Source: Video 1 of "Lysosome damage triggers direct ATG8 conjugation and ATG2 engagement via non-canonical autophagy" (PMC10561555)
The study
The authors use live and fixed imaging, biochemistry, drugs and gene knockouts in cultured cells to study how ATG8/LC3 proteins, which can be attached to membrane lipids, behave when lysosomes are damaged, and which autophagy-related pathway is involved.

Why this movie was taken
It is part of the basic live description of LC3A after adding a lysosome-damaging agent. MCF10A cells (human mammary epithelial line) express GFP-LC3A (green, the only channel), which reports where LC3A is in the cell. They are treated with LLOMe (L-leucyl-leucine methyl ester, 250 µM), a lysosome-damaging compound. There is no lysosome or nuclear marker. Single panel, spinning-disc confocal, image stacks every 30 s; the printed clock is min:s and runs from 00:00 to 25:00. Playback is 4 frames/s. The exact moment of LLOMe addition relative to 00:00 is not stated. No scale bar is visible in the frames supplied; the methods give 108 nm pixels at acquisition, but whether this file keeps that scale is unsure.

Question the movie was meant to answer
Does the distribution of GFP-LC3A change during LLOMe treatment, and if so how, when and where in the cells?

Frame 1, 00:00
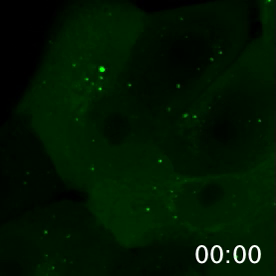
GFP-LC3A reports where this ATG8 protein sits in a small epithelial patch of MCF10A cells. Unconjugated LC3A is soluble. ATG16L1-containing machinery can link it to lipid, classically phosphatidylethanolamine on forming autophagosomes, so the reporter gathers into dots. From other work, the same conjugation can also occur directly on single membranes, including stressed lysosomes. LLOMe enters lysosomes, where cathepsin C polymerises it into membrane-disrupting products; cells can answer by repairing the leaky membrane, conjugating ATG8s to it, or later removing the organelle by lysophagy. The experiment asks whether and where LC3A moves once lysosomes are injured.

At this moment most LC3A appears soluble: it fills the cytoplasm as a diffuse haze whose level differs between neighbours, probably through unequal expression. The haze also seems to enter the nuclei, whose outlines barely stand out in the brighter cells. The small dark rounded spots inside several cells are therefore more likely nucleoli than whole nuclei, though nothing marks either. Each cell carries only a few scattered puncta, with a loose cluster and one much brighter body in the most strongly expressing cell. These fit basal autophagosomes or autolysosomes, but without a lysosome marker they could be other LC3A-positive structures or aggregates. No widespread recruitment is evident, but since the timing of LLOMe addition is unstated, this is an early reference rather than a proven untreated baseline.

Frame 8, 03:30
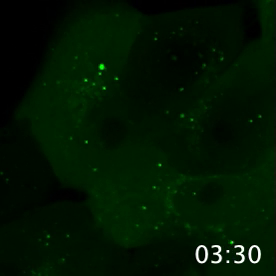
The cells may be starting to move LC3A from the soluble pool onto membranes, though only a small fraction so far. For about the first two minutes the reporter barely changes. Then, from roughly 02:30 to 03:30, faint new puncta appear in several cells: around the probable nucleus of a dim cell, among the older cluster in the brightest cell, and along the margin of a lower cell, where a smooth band turns granular. Most of the original bright puncta persist with only short displacements, so the added dots look more like new recruitment than rearrangement of old ones.

Weak, scattered dots would fit ATG8 conjugation beginning on injured lysosomes, since lysosomes are numerous and often perinuclear. New autophagosomes, or vesicles moving into the imaged volume, could look similar, although the near-simultaneous change in several cells makes chance movement less likely. The cytoplasmic haze is not obviously depleted, so most LC3A probably remains soluble.

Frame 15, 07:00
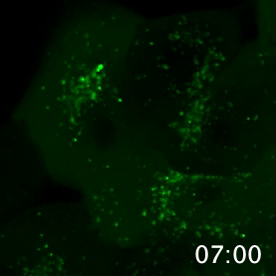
The cells are now moving LC3A onto membranes in large numbers, which confirms the tentative start seen earlier. From 03:30 to about 05:00 the faint granules strengthen gradually. By 06:00 to 07:00 they have become dense fields of puncta in every well-seen cell: beside the probable nuclei of the upper cells, and along the margin of the lower cell, where the band resolves into crowded dots. Much of the signal intensifies where weak granules already lay, so LC3A is probably loading onto compartments already present rather than being carried in.

This near-synchronous build-up, concentrated near nuclei, fits conjugation onto many injured lysosomes at once. In other work, the V-ATPase can recruit ATG16L1 to stressed lysosomes to drive it. A burst of new autophagosomes remains possible, since no lysosome marker is present and ring-shaped outlines are not clearly resolved. Diffuse LC3A persists, so the soluble pool is not exhausted.

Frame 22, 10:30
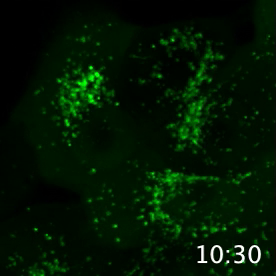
The cells are loading LC3A onto membranes faster than before, and the soluble pool is now visibly paying for it. Punctate signal rises about two and a half times from 07:00 to 10:30, with the gain per minute still climbing at the end. In the brightest cell the cytoplasmic haze fades as its perinuclear puncta strengthen. Bleaching could contribute, but it would not brighten the puncta, and the haze in the cell at the upper right edge holds up better.

The clusters keep their overall shapes in all the well-seen cells, drifting only slightly with the cell layer, so LC3A is probably still accumulating on resident compartments. The older bright body stands out less as its neighbours catch up. This sustained, cell-wide loading fits conjugation onto damaged lysosomes, although new autophagosomes are not excluded. Crowded dots merge into patches, which could mean lysosome clustering, swelling or simply unresolved neighbours.

One LC3A-bearing membrane already draws out into a thin tubule. In the dim upper cell, a punctum beside the brightest cell gains a short tail at 08:00, which lengthens by 09:00 and is still there at 10:30. Its persistence argues against a passing vesicle, so membrane remodelling probably begins while loading is still in progress.

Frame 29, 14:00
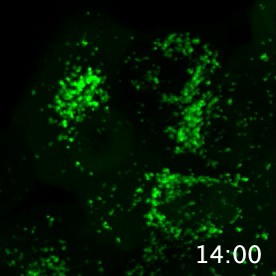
The cells keep drawing cytoplasmic LC3A onto membranes at about the fastest pace so far, and punctate signal rises by a further 60% between 10:30 and 14:00. In the brightest cell the surrounding haze thins and a faint disc is left standing out around the dark spot. This is probably the nucleus, holding soluble LC3A around a nucleolus. In other cells, EGFP-LC3 crosses the nuclear envelope slowly (PMC2843706), so this pool would lag behind the cytoplasm. Bleaching alone should not dim the cytoplasm more than this disc, so the unequal loss favours real consumption of the cytoplasmic pool. The cell at the upper right edge dims only slightly.

The clusters largely keep their arrangement, and many dots look chunkier. Injured lysosomes may be swelling, though brighter LC3A coats or close neighbours would look the same.

More LC3A-bearing membranes now form thin tubules. From about 12:30 a punctum above the brightest cell's cluster grows a short spike that roughly doubles in reach by 13:30 to 14:00. Faint threads also leave the central cluster, one toward the upper right from about 11:30 and one toward the brightest cell by 13:30. A tubule attached to a punctum suggests that LC3A sits on a continuous, deformable membrane, more like a lysosome than a typical autophagosome. There is no visible sign yet of recovery or clearance.

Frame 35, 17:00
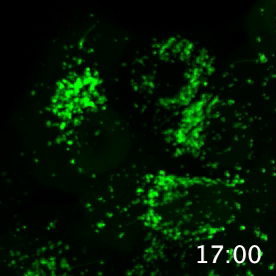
The cells now lengthen and multiply the LC3A-bearing tubules that had begun to form, while recruitment starts to slow. The thread above the brightest cell's cluster roughly doubles in length between 14:00 and 17:00. Near the upper right edge, a smaller punctum sends out a thread from about 15:00; it bends and grows toward a large bright punctum, and by 17:00 it reaches it. Its near end then rests on a small bead set apart from the rest of the parent body, so part of that body may have split off or slid along the thread. Two more threads leave the central cluster toward the brightest cell, and another leaves the left margin of the lower cell.

In other work, LLOMe-damaged lysosomes extend tubules along microtubules and sort them into vesicles (PMC12459091). That these are such tubules is a guess, since autolysosomes can also tubulate.

Punctate signal still rises by about a quarter over this interval, but the number of separable puncta hardly changes. The cells therefore probably thicken the LC3A coat on compartments already labelled rather than recruit to new ones, although crowding hides neighbours. The brightest cell's cytoplasm thins further around the probable nucleus, so conjugation still outpaces release, with no clear clearance.

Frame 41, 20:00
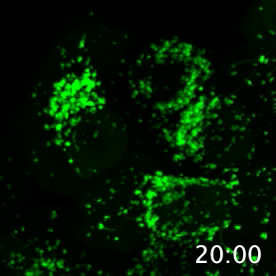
The cells slow LC3A recruitment but do not yet stop it, while the LC3A-bearing membranes keep remodelling. Punctate signal rises by about another 15% between 17:00 and 20:00, at little more than half its fastest rate, and the brightest cell's cytoplasmic haze thins by roughly a third more. Soluble LC3A or free conjugation sites may be running short, or release may be catching up.

The tubules are dynamic and differ in lifetime. The thread above the brightest cell's cluster shortens from about 17:30 to a stub by 19:00 to 20:00, through retraction, breakage or tilting out of the imaged volume. To the left of the lower cell, a punctum sends a long straight thread as far as that cell's margin by 19:00 to 19:30, and by 20:00 only a short tail remains. The bridge near the upper right edge persists, a second long straight thread appears below it by 19:30, and another is visible beneath the lower cell's margin from about 18:00. Such fast extension and loss fits pulling by microtubule motors, as in other LLOMe-treated cells (PMC12459091), but motors are not shown here and no detached carrier can be followed.

In the lower cell, a few dots hint at hollow outlines, as expected if LC3A coats the limiting membrane of swollen lysosomes, although closely packed dots could mimic this. Clearance is still not evident.

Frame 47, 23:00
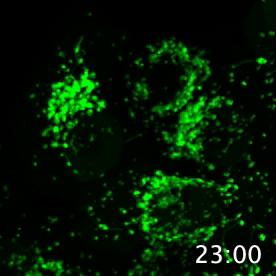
The cells now bring LC3A recruitment close to a plateau, with punctate signal rising only about 5% from 20:00 to 23:00, while the labelled membranes keep reshaping. The clusters neither disperse nor clear, so damaged compartments probably remain coated, with conjugation and release near balance or little soluble LC3A left.

The thread to the left of the lower cell shows repeated extension and shortening: it regrows to reach a neighbouring punctum by 20:30 to 21:00, is short again by 22:30, and extends once more at 23:00. The stub above the brightest cell's cluster changes little.

One tubule may break free. At 21:00 a thread lies against small puncta at the edge of the central cluster; at 21:30 a thread of similar length and tilt, with a bead at one end, lies farther out in the puncta-poor region beside the brightest cell's probable nucleus, and the first is gone. It stays there to 23:00 with no visible parent. Scission and transport of an LC3A-positive tubule would explain this, although one thread could have faded as another came into view between frames.

Beneath the lower cell, the long tubule bends, and by 22:30 to 23:00 its upper end meets a bright punctum. That fits a membrane continuous with a vesicle, although contact or overlap would look the same.

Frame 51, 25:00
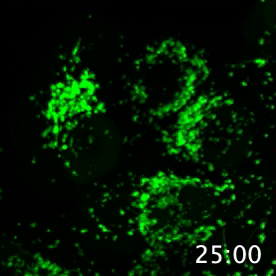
The cells keep LC3A on their membranes at plateau while one long tubule probably divides. Beneath the lower cell, this tubule meets a punctum at 23:00, but by 23:30 it runs past that punctum toward a beaded streak, from which a fine thread reaches farther out at 24:00. By 24:30 a gap separates a short, hooked lower piece from an outer piece made of beads and a thread. At 25:00 the lower piece is straighter, the gap remains and the outer piece still carries its beads. Scission under motor pulling would explain this and could release LC3A-bearing membrane, although the middle may simply have thinned or left the imaged volume. It is the most directly followed candidate for division so far, because the continuous thread is seen just before the gap. A neighbouring tubule remains intact to the end.

The free-lying thread between the brightest cell's probable nucleus and the central cluster curls and shortens, as if it lost tension, while the one near the upper right edge persists.

The clusters neither disperse nor clear. LC3A has thus moved from cytoplasm to many perinuclear and scattered compartments, most rapidly between about 08:00 and 14:00, and stays there through 25:00. Lysosomal identity fits the LLOMe treatment but is not shown by this reporter alone.

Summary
LLOMe becomes membrane-disrupting inside lysosomes; in other work, cells answer by conjugating ATG8 proteins such as LC3A to the injured membranes. In this movie LC3A starts mostly diffuse, with a few puncta per cell (00:00). Faint new puncta appear from about 02:30 and become dense fields in all well-seen cells by 06:00 to 07:00, yet only about a sixth of the final punctate signal is present then. Loading is fastest from about 08:00 to 14:00, slows after that and approaches a plateau after about 20:00. The cytoplasmic haze thins throughout, most clearly in the brightest cell, so the cells probably draw on their soluble pool to coat compartments that largely keep their arrangement. The strongest clusters lie beside probable nuclei. LC3A-bearing tubules appear while loading is still fast: one from about 08:00, several from 11:30 to 14:00, and more after 15:00. They extend, shorten and bend; one may break free at 21:30 and another may divide at 24:30. No clearance is evident by 25:00. Damaged lysosomes are the likely targets, but the reporter alone does not identify them.

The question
Yes: LC3A moves from a mainly diffuse distribution to many puncta, clustered beside probable nuclei and scattered elsewhere. The movie answers clearly that this happens, and when on its own clock: first signs at 02:30 to 03:30, fastest gain around 08:00 to 14:00, half the final signal by about 12:00, about nine tenths by 20:00, still present at 25:00. Comparing 00:00, 07:00, 14:00 and 25:00 shows it; 14:00 also shows loss of cytoplasmic haze. It answers "where" only partly, because no lysosome marker identifies the compartments. Delay from LLOMe addition is unknown, no untreated control is shown, and the movie cannot separate single-membrane conjugation from new autophagosomes.

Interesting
1. LC3A-bearing membranes form tubules while loading is still under way (first at 08:00, when about a fifth of the final signal is present). Tubulation therefore need not wait for full coating. In other work, LLOMe-damaged lysosomes extend tubules along microtubules and sort them into vesicles (PMC12459091). I am confident tubules exist, but unsure of their identity, function or scission. Image LC3A with LAMP1 and microtubules at shorter intervals; apply nocodazole; compare conjugation-deficient LC3A and ATG16L1 mutants.

2. A probable nucleus in the brightest cell keeps soluble LC3A longer than the cytoplasm around it. From equal starting levels, the displayed nuclear haze falls to roughly half by 25:00 and the cytoplasmic haze to roughly an eighth. EGFP-LC3 crosses the nuclear envelope slowly in other cells (PMC2843706), so slow export could delay supply. Confidence is moderate: the haze of the cell at the upper right edge also halves, so bleaching could explain much of the nuclear loss, but not the larger cytoplasmic loss. Use a nuclear marker, photoactivatable LC3A and untreated bleaching controls.

3. Bright and dim cells reach half of their final punctate signal at similar times (about 11:00 to 12:30) despite unequal starting LC3A, though the lower cell keeps gaining longest. Damage or available conjugation sites, rather than LC3A supply, might set the pace. Confidence is low: few cells, and display saturation in the brightest cluster could mask further gain. Quantify unsaturated stacks across expression levels and LLOMe doses, and test endogenous tagged LC3A.

